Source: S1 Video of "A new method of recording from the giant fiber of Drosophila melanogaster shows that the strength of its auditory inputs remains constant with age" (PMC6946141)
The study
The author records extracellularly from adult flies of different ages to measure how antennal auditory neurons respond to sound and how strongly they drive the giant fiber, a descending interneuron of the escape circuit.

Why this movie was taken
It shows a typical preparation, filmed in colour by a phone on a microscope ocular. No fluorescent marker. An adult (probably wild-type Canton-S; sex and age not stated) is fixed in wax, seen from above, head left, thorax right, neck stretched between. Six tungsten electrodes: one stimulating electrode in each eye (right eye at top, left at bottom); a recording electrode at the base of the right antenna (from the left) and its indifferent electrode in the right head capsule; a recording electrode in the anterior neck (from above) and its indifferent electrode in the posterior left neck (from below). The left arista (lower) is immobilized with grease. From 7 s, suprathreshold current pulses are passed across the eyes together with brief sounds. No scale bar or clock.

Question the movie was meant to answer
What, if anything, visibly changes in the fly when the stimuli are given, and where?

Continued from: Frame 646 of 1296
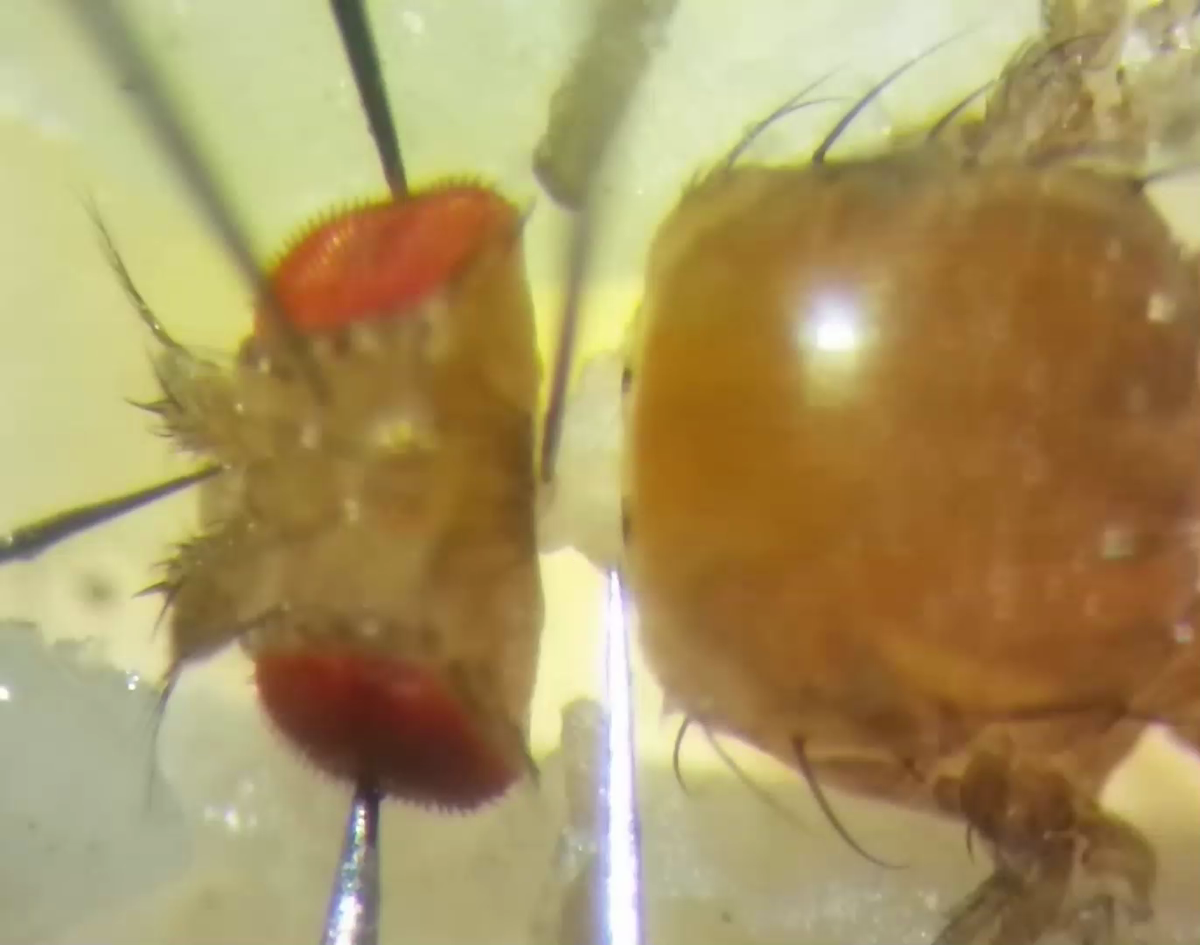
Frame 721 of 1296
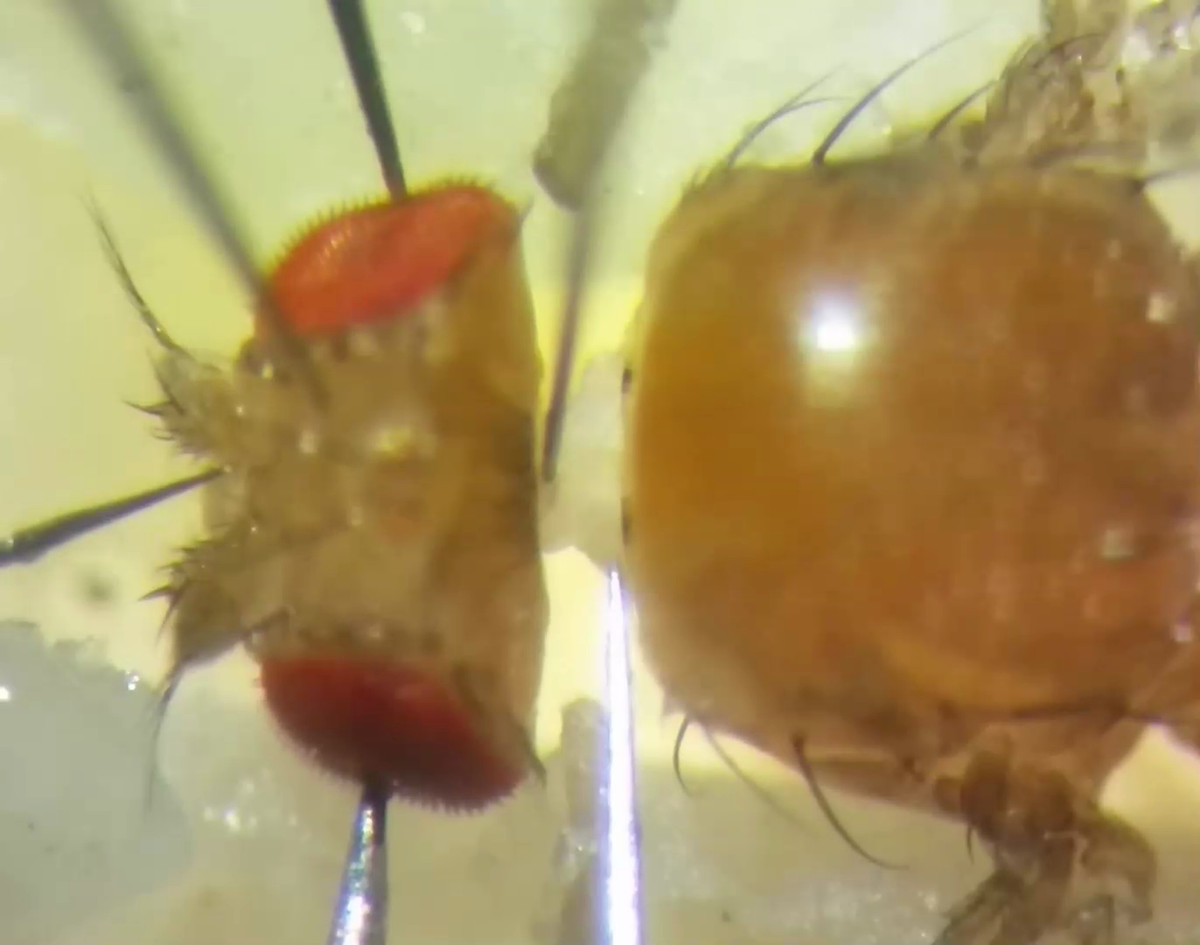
The fly jerks both antennae backward at frame 664, again 72 frames after the last jerk, and they swing most of the way forward within about six frames. The left thoracic bristles hop forward and the wing base shifts toward the midline in the same three frames. This keeps the steady 2.4 s rhythm (at 30 frames per second), so the jerk is probably the response to one more eye pulse, with the thoracic twitch a possible sign of giant fiber output.

The head then turns to its left, starting about a second later. The left eye, the cheek behind it and the left antennal base slip back toward the thorax, while the right eye edges slightly forward, building up over about 24 frames (0.8 s). This turn does not start at a stimulus time and is too slow for a twitch. Neck muscles on the left may be shortening, through spontaneous descending commands or as a late effect of stimulation. However, the left eye electrode moves with the eye, so it may instead be pushing the head. The antennae keep their posture on the head, and the thorax and leg base hold still during the turn.

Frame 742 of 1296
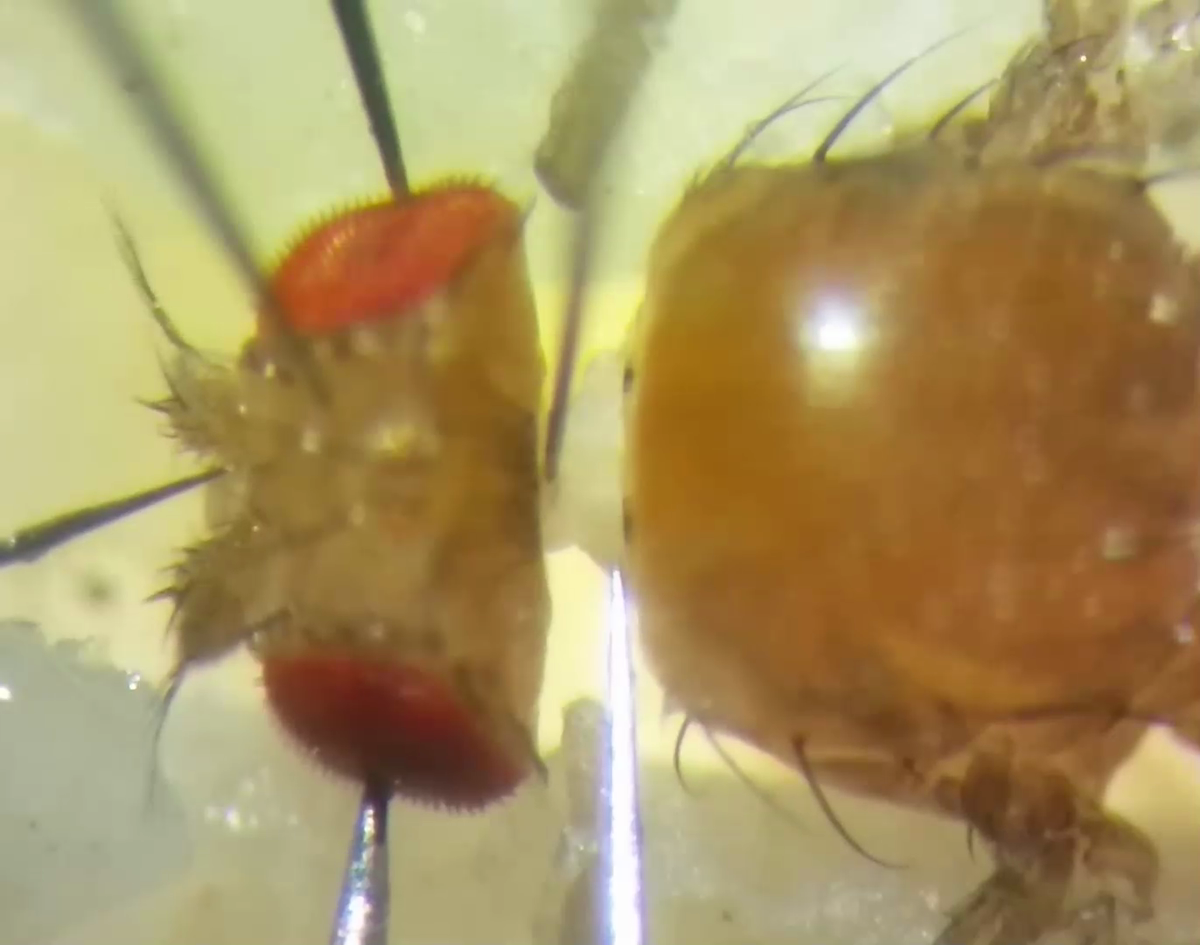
The fly jerks both antennae backward again at frame 739. The right arista swings back within three frames, and the second-segment bristles on both sides move the same way by less. The head hardly moves in those frames, so this is antennal muscle, not a head turn. The jerk falls about 75 frames after the last, in step with the series, so it is probably the response to another eye pulse and not an occasional flick.

The thorax shows a faint matching sign: the wing base shifts toward the midline and the left lateral bristles edge forward. A small shift of the whole preparation earlier in this interval makes this one weaker evidence for a thoracic twitch than the previous ones.

The head stays turned to its left, wavering slightly, and does not return. The turn was therefore not a brief neck-muscle twitch; sustained muscle tone or a push from the eye electrode fits better.

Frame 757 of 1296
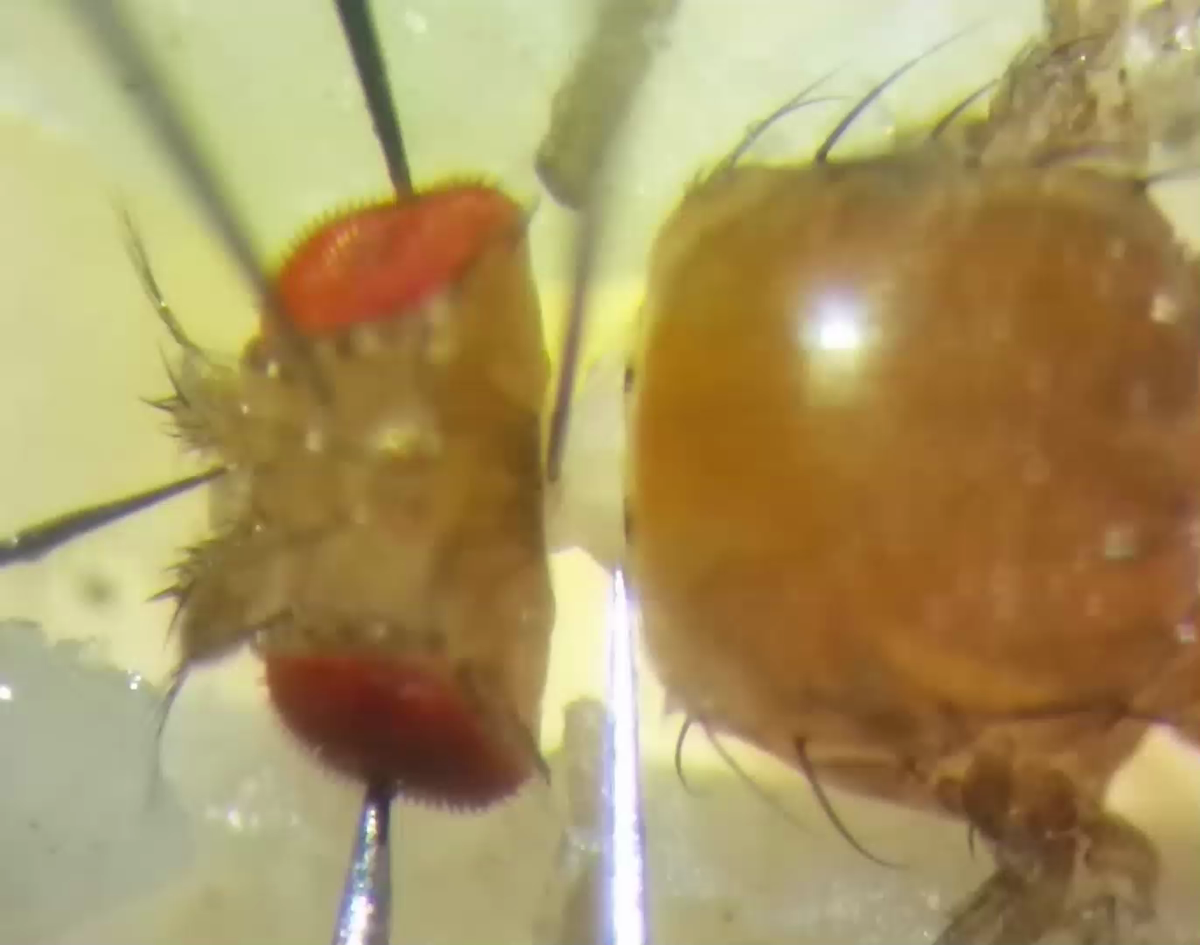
The fly's antennae do not recover from the last jerk as they usually do. The right arista tilts still farther back and the second segments stay retracted, so antennal muscles probably go from a brief contraction to a held one.

The head meanwhile draws back toward the thorax over about half a second at 30 frames per second. Both eyes and the rear head margin shift backward, so this is retraction more than the earlier turn, and the left side stays farther back than the right. Part of the antennal shift is carried by the head, but the arista tilts relative to it. Retractor muscles in the neck may be gaining tone, through descending commands or as a late effect of the current. The eye electrodes move with the head and the whole preparation shifts slightly as well, so a mechanical share is possible.

The thorax and leg base hold nearly still. This resembles the start of the earlier whole-body pull, which also followed an antennal jerk, though here the thorax has not joined.

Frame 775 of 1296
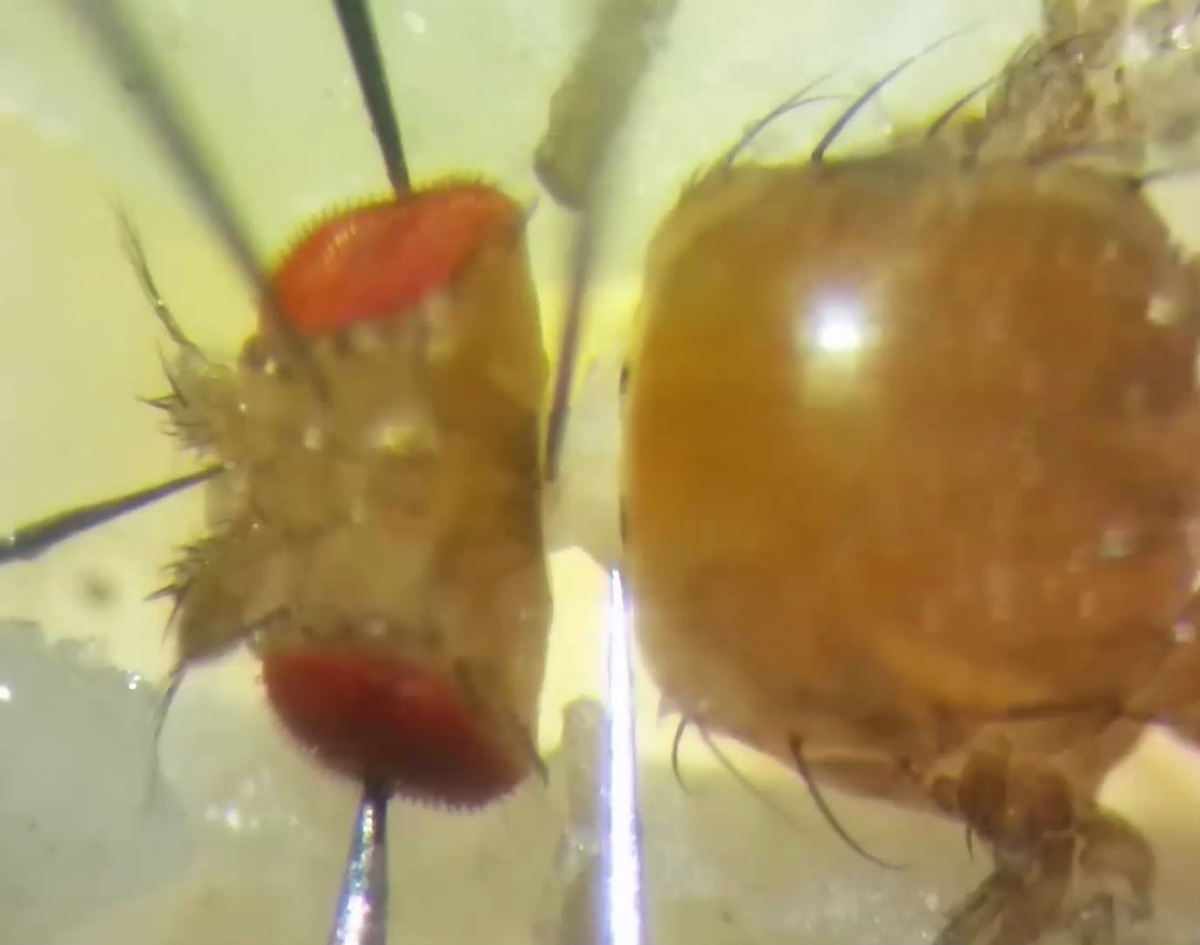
The fly's thorax starts to pull forward, about 0.8 s after the last antennal jerk at 30 frames per second. The advance begins near frame 763-766 and builds over the last 10 frames or so: the front edge, the lateral bristles and the leg base all move toward the head, while the wax moves much less. The head, which had drawn back, starts to come forward on both sides, so the neck gap narrows less than it otherwise would.

This resembles the earlier whole-body pull, with the thorax advancing while the antennae stay retracted. Leg or body-wall muscles are probably drawing the body forward against the wax. The advance is gradual and falls between stimulus times, so it does not look like a giant fiber twitch. The repeat after an antennal jerk suggests a delayed or sustained motor response, but two such episodes could also be spontaneous struggling. The neck and eye electrodes shift along, so some mechanical displacement is not excluded. No new antennal jerk occurs.

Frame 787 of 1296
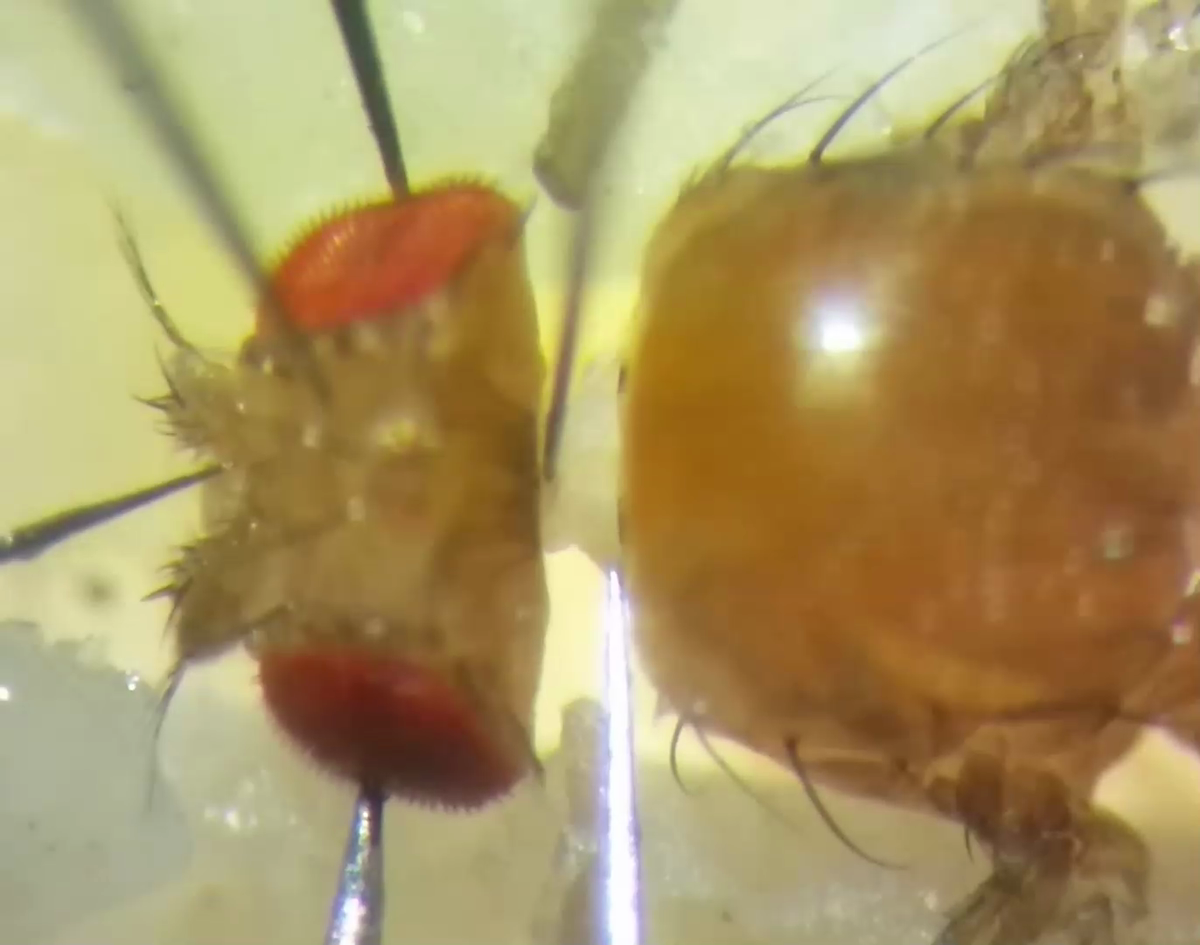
The fly holds its forward pull while the head turns back. The thorax advances a little farther, its left bristles most, and the leg base moves with it, so leg or body-wall muscles are probably still shortening. The antennae stay retracted on the head. A twitch driven by the giant fiber should have relaxed by now, so this is sustained effort.

The left side of the head swings forward, undoing part of the earlier leftward turn and retraction. The left eye and the cheek behind it move away from the thorax, almost all in the last three or four frames (about 0.1 s at 30 frames per second), while the right eye moves much less. Left neck muscles may be relaxing, or their opponents contracting, so the head yaws back toward the midline. The left eye electrode moves with the eye, so a push from it, or elastic release of the stretched neck, remains possible. No new antennal jerk appears.

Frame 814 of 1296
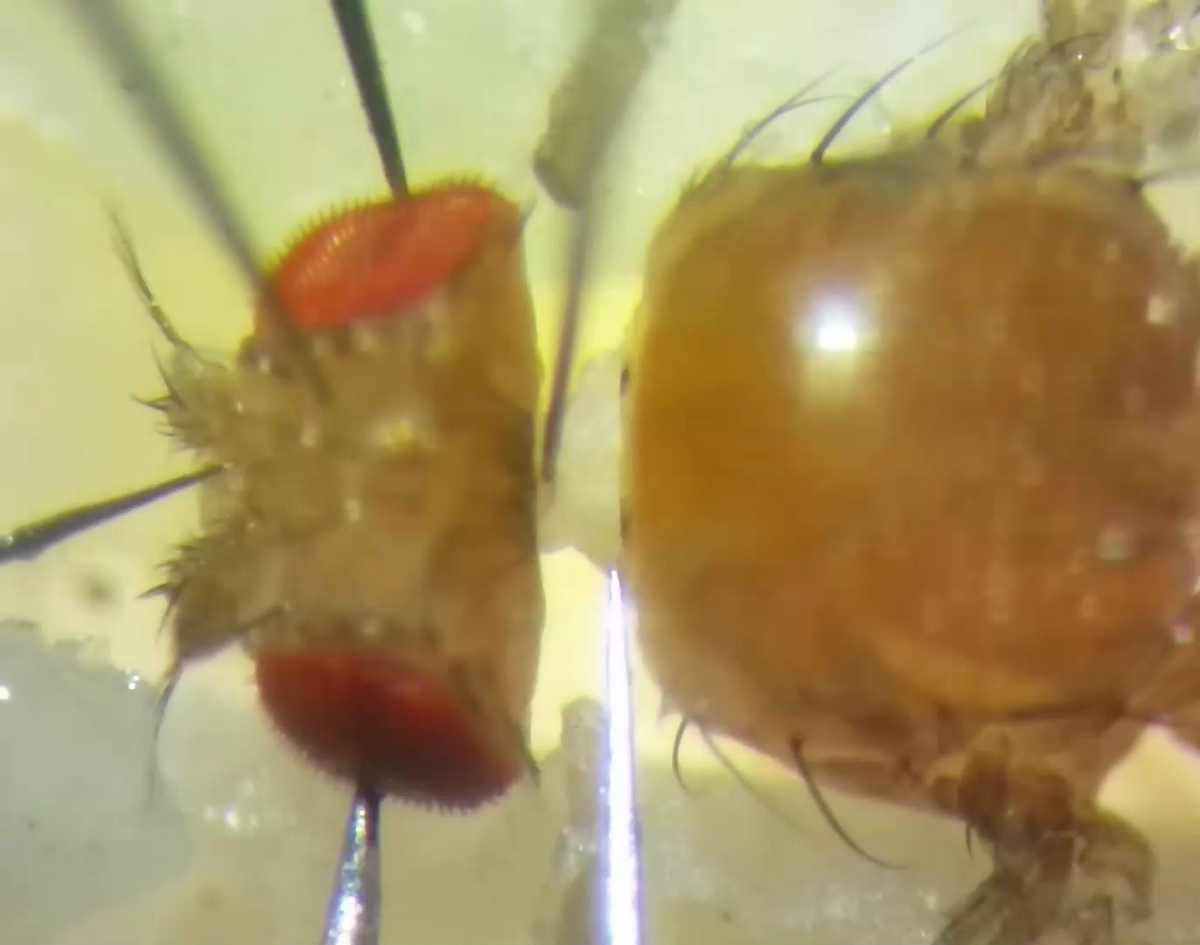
The fly holds its pull for most of the interval and then lets go abruptly. The left side of the head finishes its forward swing within the first few frames, again mainly a yaw toward the midline. The thorax stays forward and the antennae stay retracted until about frame 808. Between frames 808 and 814 the front edge, lateral bristles and leg base spring back by more than half their displacement, in about 0.2 s at 30 frames per second.

The release begins at frame 811, 72 frames after the last antennal jerk, just when another stimulus is due. The earlier whole-body pull also sped up its release at a stimulus time. A pulse may therefore interrupt the sustained contraction, perhaps by resetting the motor activity that holds it, but two cases could be coincidence. As then, no backward antennal jerk is visible, probably because the antennae are already drawn back.

A quick recoil through stretched neck, legs and cuticle fits a sudden loss of muscle tone better than passive settling. It does not by itself show giant fiber output.

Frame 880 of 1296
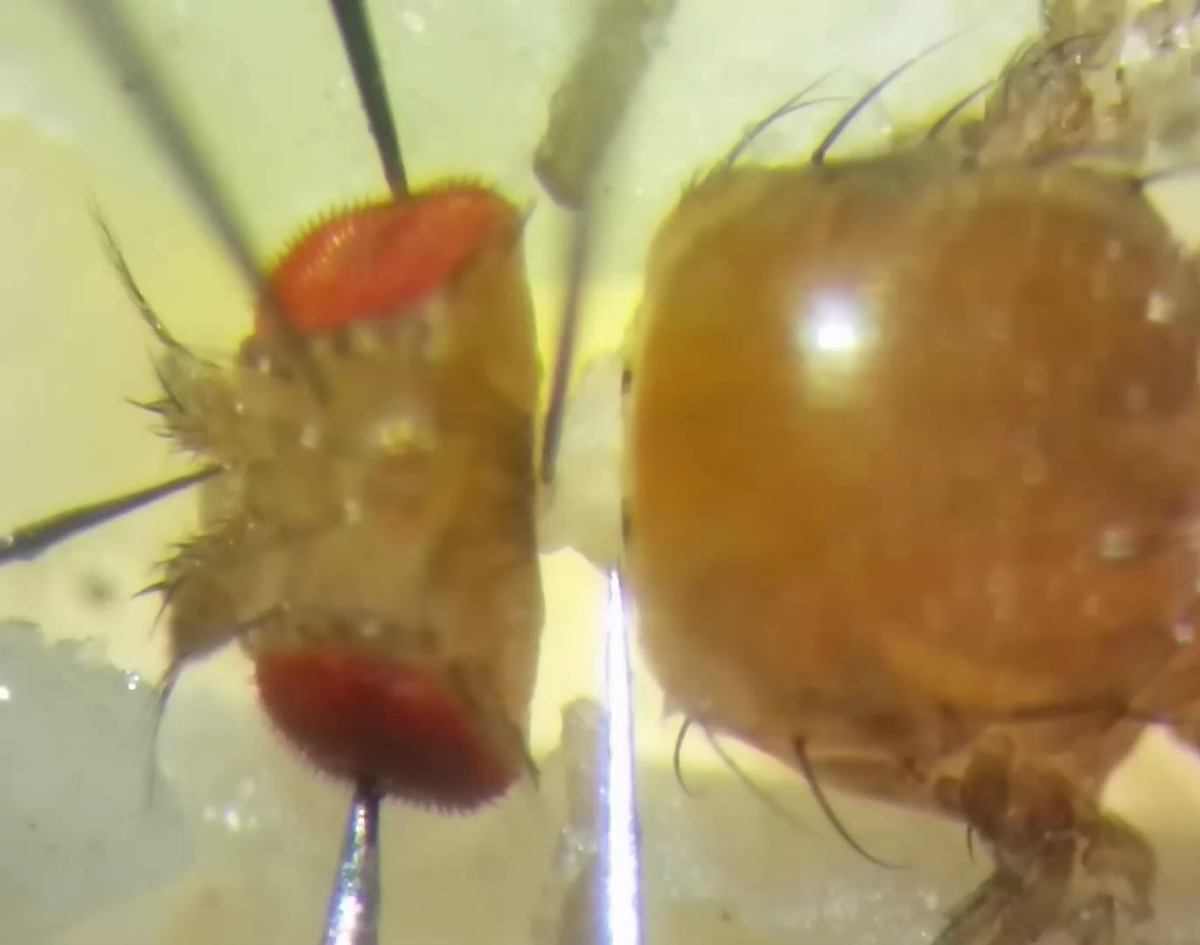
The fly finishes letting go. Both antennae swing forward: the right arista moves most of the way within the first three frames, about 0.1 s at 30 frames per second, and the second segments follow on both sides over about half a second. The thorax, its lateral bristles and the leg base complete their recoil over the first 25 frames or so, and the head edges forward to its resting place. The fly then holds still, apart from a slight backward drift of the right antenna near the end.

Because the second segments move too, sound rocking the third segment is unlikely to be the cause. Antennal muscles are probably releasing a held pull together with the neck and body muscles, so the whole posture seems to have been one coordinated effort. Its sudden end, just after a stimulus was due, is what makes an effect of the pulse plausible.

No new jerk occurs in the remainder, as expected for the gap before the next stimulus.

